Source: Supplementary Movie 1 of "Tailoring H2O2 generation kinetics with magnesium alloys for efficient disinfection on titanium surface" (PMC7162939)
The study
The authors join titanium to magnesium alloys so that hydrogen peroxide forms near the titanium surface. They test different peroxide doses and the metal systems on E. coli and on living zebrafish embryos, looking at the embryos' overall form, vessels, heart and liver.

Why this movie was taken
It is the control in a set of six heart movies; the other five show embryos treated with hydrogen peroxide (10 to 200 µM) from 6 hours post-fertilization (hpf). This embryo is Tg(cmlc2:EGFP), 72 hpf, without peroxide. Green is EGFP, which marks cardiac tissue in this line; the rest of the field is dark. Single panel, 320 by 240 pixels, with no labels, clock or scale bar in the frames shown. Frame interval, scale and orientation are not stated, and no chamber or other part of the heart is labelled. The file was matched to the control by file number and list order.

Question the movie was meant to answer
How does the green-labelled heart of an untreated embryo move and change shape over time, as a reference for the treated embryos?

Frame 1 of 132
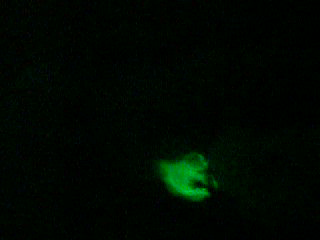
The film shows the heart of a three-day-old zebrafish embryo, made visible by its own muscle: the cmlc2 (myl7) promoter, which drives a cardiac myosin light chain gene, here makes EGFP, so cardiomyocytes glow while blood, endocardium and surrounding tissue stay dark. At this age the heart is known to be a looped, two-chambered pump. Pacemaker cells near the venous inflow start each beat; the impulse crosses the atrium, slows at the atrioventricular canal, then spreads through the ventricle. Calcium released in each myocyte drives actomyosin shortening, so the atrium empties into the ventricle, which then ejects through the outflow tract. Reported rates in unexposed embryos and larvae run from a little over two beats per second at two to three days (PMC13498993) to about four in larvae of three to five days (PMC8771564).

This embryo received no peroxide, so its rhythm and shape set the reference for hearts exposed from 6 hpf, before the heart forms.

The myocardium is already organised into a compact, curved organ: a broad, strongly labelled wall bends around a dark recess, probably lumen or a gap between folded parts, and joins a smaller, fainter, rounded part with a bright rim, as expected of a thin-walled hollow structure. These could be different chambers, but overlap in depth prevents assignment. A single frame cannot reveal the phase of the beat.

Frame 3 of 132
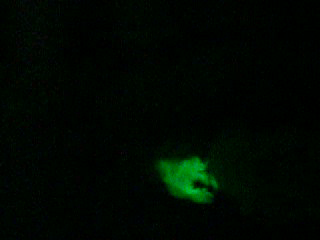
The heart is beating: the small rounded part closes down as its cardiomyocytes shorten, most likely the emptying stroke of one chamber. The collapse is already complete at frame 2, one frame after the dome was distended, leaving a lower, compact mass of strong EGFP with a flat top. At frame 3 most of that mass is still gathered, but its edge is jagged and a small bump rises from it, probably the first sign of reopening. EGFP synthesis is far too slow to explain the brightening where the faint interior was. Instead, the same labelled walls are probably drawn together and thickened, putting more myocardium along each line of sight, though tilting of the heart could add to it.

The rest of the myocardium moves as well. The end of the broad wall beside the recess shifts outward, the wall opposite it dims, its outer border goes from rounded to flatter and slightly indented, and a thin flap beyond the recess brightens and joins the main mass, so the recess becomes more enclosed. This could be a neighbouring chamber filling or simply being pulled by the contraction; without visible blood the two cannot be separated. The thin, collapsing part would suit an atrium, but that remains a guess.

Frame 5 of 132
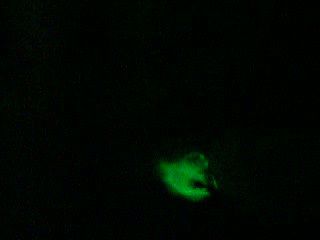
The small chamber is now relaxing and refilling. Its wall balloons back out into a rounded, thin-rimmed dome, and the faint interior returns, partly by frame 4 and clearly by frame 5. The whole picture also becomes about a fifth dimmer at frame 4, so only brightness relative to the rest of the heart is informative; on that measure the dome interior still loses roughly 40 percent between frames 3 and 5 while the broad part's outer wall gains about 30 percent. The same EGFP-labelled myocardium is therefore probably being spread over a larger surface in one place and gathered in the other, which supports the earlier reading that the brightening came from wall gathering. Collapse took about one frame, while reopening is spread over two, as expected if active shortening is followed by calcium reuptake, cross-bridge release and stretching by returning blood, none of which is visible here.

The broad part moves the opposite way: its end beside the recess draws back and its outer border becomes smooth and rounded, while the flap thins to a separate sliver and the recess opens outward again. Ventricular ejection during atrial filling would produce this alternation, and it modestly strengthens the guess that the thin chamber is the atrium. Elastic recoil or rocking of the whole heart could also contribute.

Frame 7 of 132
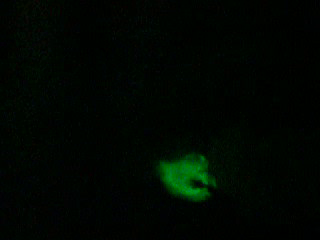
The small chamber has begun its next contraction, so its cycle of emptying and refilling is starting to repeat. Its dome is slightly lower, the clear interior seen at frame 5 has begun to fill with EGFP signal, and the bright part of its rim has moved inward. This is the gathering of myocardium seen in the first collapse, but less complete: a rounded outline remains, so the cardiomyocytes are probably caught early in shortening, although a tilt of the chamber could contribute.

The flap thickens and rejoins the main mass, narrowing the mouth of the recess, as it did at the first collapse. The end of the broad part farthest from the recess becomes blunter and a little fuller and its outer wall slightly dimmer, while its far border hardly moves. Relaxation and filling as the small chamber empties would fit the proposed atrium-to-ventricle sequence, but passive pulling remains possible. Frame 6 is a repeat of frame 5, so the two contractions begin about five new images apart. That is sparse sampling of each beat, and without a frame interval it gives no heart rate.

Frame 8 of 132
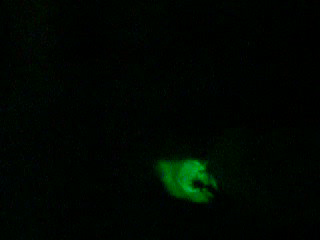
The small chamber completes the contraction that began at frame 7. Its remaining dome flattens into the heart, and its EGFP-labelled myocardium gathers into a bright, compact mass with a notched edge, much as in the first beat. This second collapse confirms a repeating cycle, with this one caught partway through and then finished one frame later.

The contracted myocardium now forms a bright arc around the recess, set off by a dimmer band from the broad part's outer wall. That outer wall is about a quarter fainter than at frame 5, its end beside the recess reaches slightly outward, and its border is straighter. A relaxed ventricle, thinned as it receives atrial blood, would look like this, so the two parts are probably in opposite phases. Two other untreated embryos in this study show a comparable bright ring around a dark centre when the neighbouring chamber dims, so the arc more likely belongs to the contracted chamber or the junction between chambers than to a fold of the dim one. Turning or shifting the whole heart within the image plane does not reproduce the change, though a tilt in depth could contribute, and with no blood labelled, filling remains an inference.

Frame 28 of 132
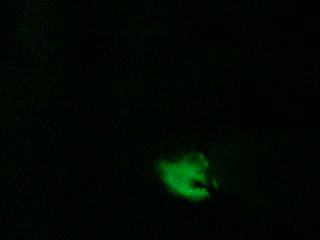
The untreated heart is still beating with the same coordinated pattern. The small chamber is relaxed again, a thin-rimmed dome with a faint interior, while the broad part is smooth, rounded and more evenly bright. This is the opposite phase to frame 8, so the difference is not lasting remodelling. Across the latest beat the myocardium returns almost exactly to its starting shape, with no net dilation, collapse or displacement.

The small chamber is distended at frame 21 and gathered by frame 23, still compact at frame 25, then reopens gradually through frame 26 to frame 28. This supports rapid active shortening followed by slower relaxation and filling. The broad part's dim outer band brightens and draws inward as the dome refills, consistent with ventricular contraction during atrial filling, although a tilt of the heart could contribute.

This beat spans about seven frames, but several of them, such as 22, 24 and 27, only repeat the image before. Counting new images alone, it lasts about five, as the first beat did, so the rhythm has not slowed.

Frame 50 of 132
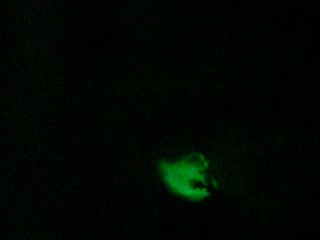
The untreated heart keeps the same two-part pumping pattern, and its form is stable. At matching relaxed phases, the thin-rimmed dome, rounded broad part and separate flap have nearly the same size and place as at frame 28. The slightly more beaded rim is too small a difference to count as remodelling.

In the latest beat the small chamber is still distended at frame 44, fully gathered by 45, compact at 47 and reopening from 49 to 50. That again supports fast shortening followed by slower relaxation and filling.

The broad part's outer wall is dim and its border flattened at frames 45 and 47, then brightens and rounds as the dome reopens. Frames 46 and 48 repeat the ones before them, so this apparent pause is only two separate images and cannot show an atrioventricular conduction delay. If these are atrium and ventricle, the order still fits atrial emptying followed by ventricular contraction, though a tilt of the heart remains possible.

With repeats set aside, this beat again takes about five new images, so the rhythm is unchanged.

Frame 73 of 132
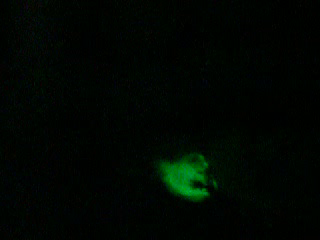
The untreated heart keeps pumping with no lasting change in shape. At matching relaxed phases, the dome, broad part, recess and detached flap look as they did at frame 50, with the dome interior and the far end of the broad part almost equally bright.

The small chamber is distended through frame 66, gathered by 68, still compact at 69, partly open at 71 and a thin-rimmed dome again at 73. The broad part's outer wall is dim and flattened while that chamber is compact, then brightens and rounds as it reopens. This again fits alternating atrial and ventricular contraction, although a tilt of the heart in depth remains possible.

The beat again takes about five new images once repeated frames are set aside, so there is no sign of a rhythm change. In other zebrafish work, some teratogens leave the heart elongated or string-like (PMC12448204); this control stays compact and folded.

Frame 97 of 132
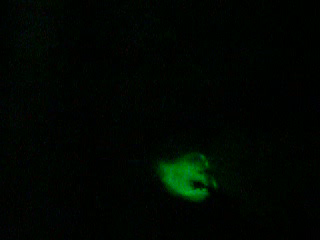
The untreated heart continues its two-part beat, and its overall form has not changed since frame 73: the myocardium stays compact and folded, with no sign of lasting dilation or wall loss.

In the latest beat, the small chamber is distended at frame 89, largely gathered by 90, compact at 92, partly reopened by 93 and a thin-rimmed dome by 95. Rapid shortening followed by slower relaxation and filling still fits, with a beat of about five new images.

Frame 97 catches a useful phase. The dome remains distended, yet the end of the broad part farthest from the recess is already fuller and brighter than at 96, and the flap has thickened slightly and narrowed the recess. Frames 21, 44 and 66 show the same combination just before a collapse. If the broad part is the ventricle, it may be starting to relax and fill before the next atrial contraction. The flap's thickening could instead be the first shortening of the atrial wall near its inflow. Either way, passive pulling by the dome's collapse is less likely as the whole explanation, though a tilt in depth could still mimic it.

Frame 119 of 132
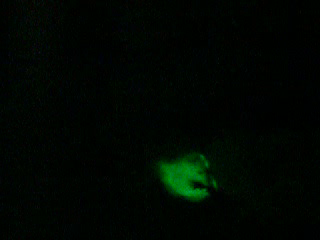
The untreated heart keeps its two-part pumping pattern, and its myocardium shows no lasting change since frame 97: the thin-rimmed dome, compact broad part and separate flap recover their relaxed form after another beat of about five new images.

This beat shows the order of events well. The small chamber is distended at 111 and well on its way to being gathered at 112, when the broad part is still fairly even and rounded but its outer wall has already begun to dim. By 114 that wall is at its dimmest and its border indented, around a bright inner arc. The dome then reopens through 116 and 117. The two changes overlap, with the broad part slightly behind, which fits an atrium emptying first and a ventricle stretching as it receives blood, although a tilt of the heart could also contribute.

Frame 119 repeats what frame 97 suggested: with the dome still distended, the end of the broad part farthest from the recess is again full and bright. Frame 111 showed less of this because it falls a little earlier in the beat. Relaxation or filling of the broad part before the small chamber contracts therefore recurs.

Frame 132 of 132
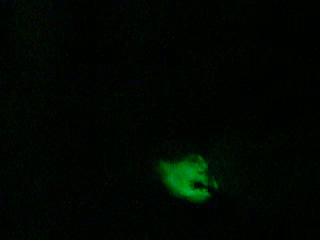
The untreated heart completes another beat and ends the film with its pumping pattern and folded form intact. The small chamber's cardiomyocytes shorten quickly, taking it from a distended dome at frame 127 to a bright, compact mass at 128. It is only starting to reopen at 130 and is a thin-rimmed dome again at 132, nearly but not fully refilled. Aligned over all beats, reopening takes about twice as long as collapse. The beat lasts 4.7 new images throughout the film, with no rhythm change.

The broad part's outer wall is already dim around the bright inner arc at 128, then brightens as the dome reopens. Over all beats its dimming trails the dome's gathering by only about a twentieth of a beat. This small lag fits a ventricle stretching as atrial blood arrives, but it is not a measure of conduction delay. Opposite-phase atrium and ventricle remain likely. Simple turning or sliding of the whole heart within the image plane does not account for the changes; a tilt in depth is not excluded.

As a reference, this control shows repeated, reversible shape changes without lasting dilation, stretching or loss of labelled myocardium. It cannot by itself show what peroxide does.

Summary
The heart of this untreated 72 hpf embryo works as a folded, rhythmically contracting pump. Its cardiomyocytes, labelled by cmlc2-driven EGFP, shorten together, then relax and are probably stretched by returning blood, which is unlabelled. The thin-walled small chamber, probably the atrium, is distended at frame 1, collapsed at 2, reopened by 5 and contracting again by 7 to 8. About 18 such contractions occur through frame 132. Forty-eight of the 132 frames only repeat the image before; counting new images, the beat is steady at 4.7 images from start to end (about 7.5 frames in the file), and the shorter first interval comes from the lack of repeats there. Aligned over all beats, collapse takes about a tenth of a beat between one-fifth and four-fifths complete, and reopening about twice that. The broad part, probably the ventricle, moves oppositely: its outer wall dims and flattens as the small chamber gathers, about a twentieth of a beat behind it, then brightens and rounds as it reopens. The myocardium recovers nearly the same relaxed form at frames 28, 50, 73 and 119, with no lasting remodelling.

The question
The movie answers the question partly. It clearly shows that the control heart beats repeatedly, regularly and reversibly while remaining compact and folded. Frames 1 to 8 show the shape cycle, frames 111 to 117 another well-sampled beat, and the kymograph its recurrence throughout. Relaxed frames 28 and 97 match frame 1 in form, although the first three frames are about a fifth brighter throughout; frame 132 is slightly less distended because it falls earlier in refilling. Turning or sliding of the heart within the image plane does not explain the changes, but a tilt in depth could add to them. Two other untreated hearts in the study, in a similar pose, also show a chamber on the yolk side contracting while the chamber in front of it swells and dims, which supports the atrium-ventricle reading. Chamber identity, blood flow, ejection and conduction delay are still not established, because chambers and blood are unlabelled. Without a frame interval or scale there is no heart rate or absolute size. One control embryo shows neither normal variation nor a peroxide effect.

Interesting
First, the heart begins to change before the dome collapses. The end of the broad part farthest from the recess fills out while the dome is still distended, as at frames 97 and 119, and the flap thickens about a tenth of a beat before the dome. This could be ventricular relaxation before atrial contraction, and atrial shortening that starts near the inflow. I am moderately confident of the order, less of the anatomy. Timestamped high-speed imaging with calcium or voltage reporters would test it.

Second, the recess stays dark and almost fixed along the kymograph line while the dome above it moves strongly, although its mouth opens and narrows in other frames. It could be a mechanically steadier inner curvature or atrioventricular junction. I am confident of the local stability, not of the anatomy. Light-sheet imaging with valve or endocardial markers would locate it.

Third, a bright inner arc stands out when the broad part's outer wall dims, as at frames 8 and 114. The other two untreated hearts show a similar bright ring around a dark centre at the matching moment, so it is more likely the contracted atrium or the atrioventricular canal than a fold of the stretched wall; confidence is moderate. Gated three-dimensional imaging with chamber-specific myosin labels and red-cell reporters would distinguish these.

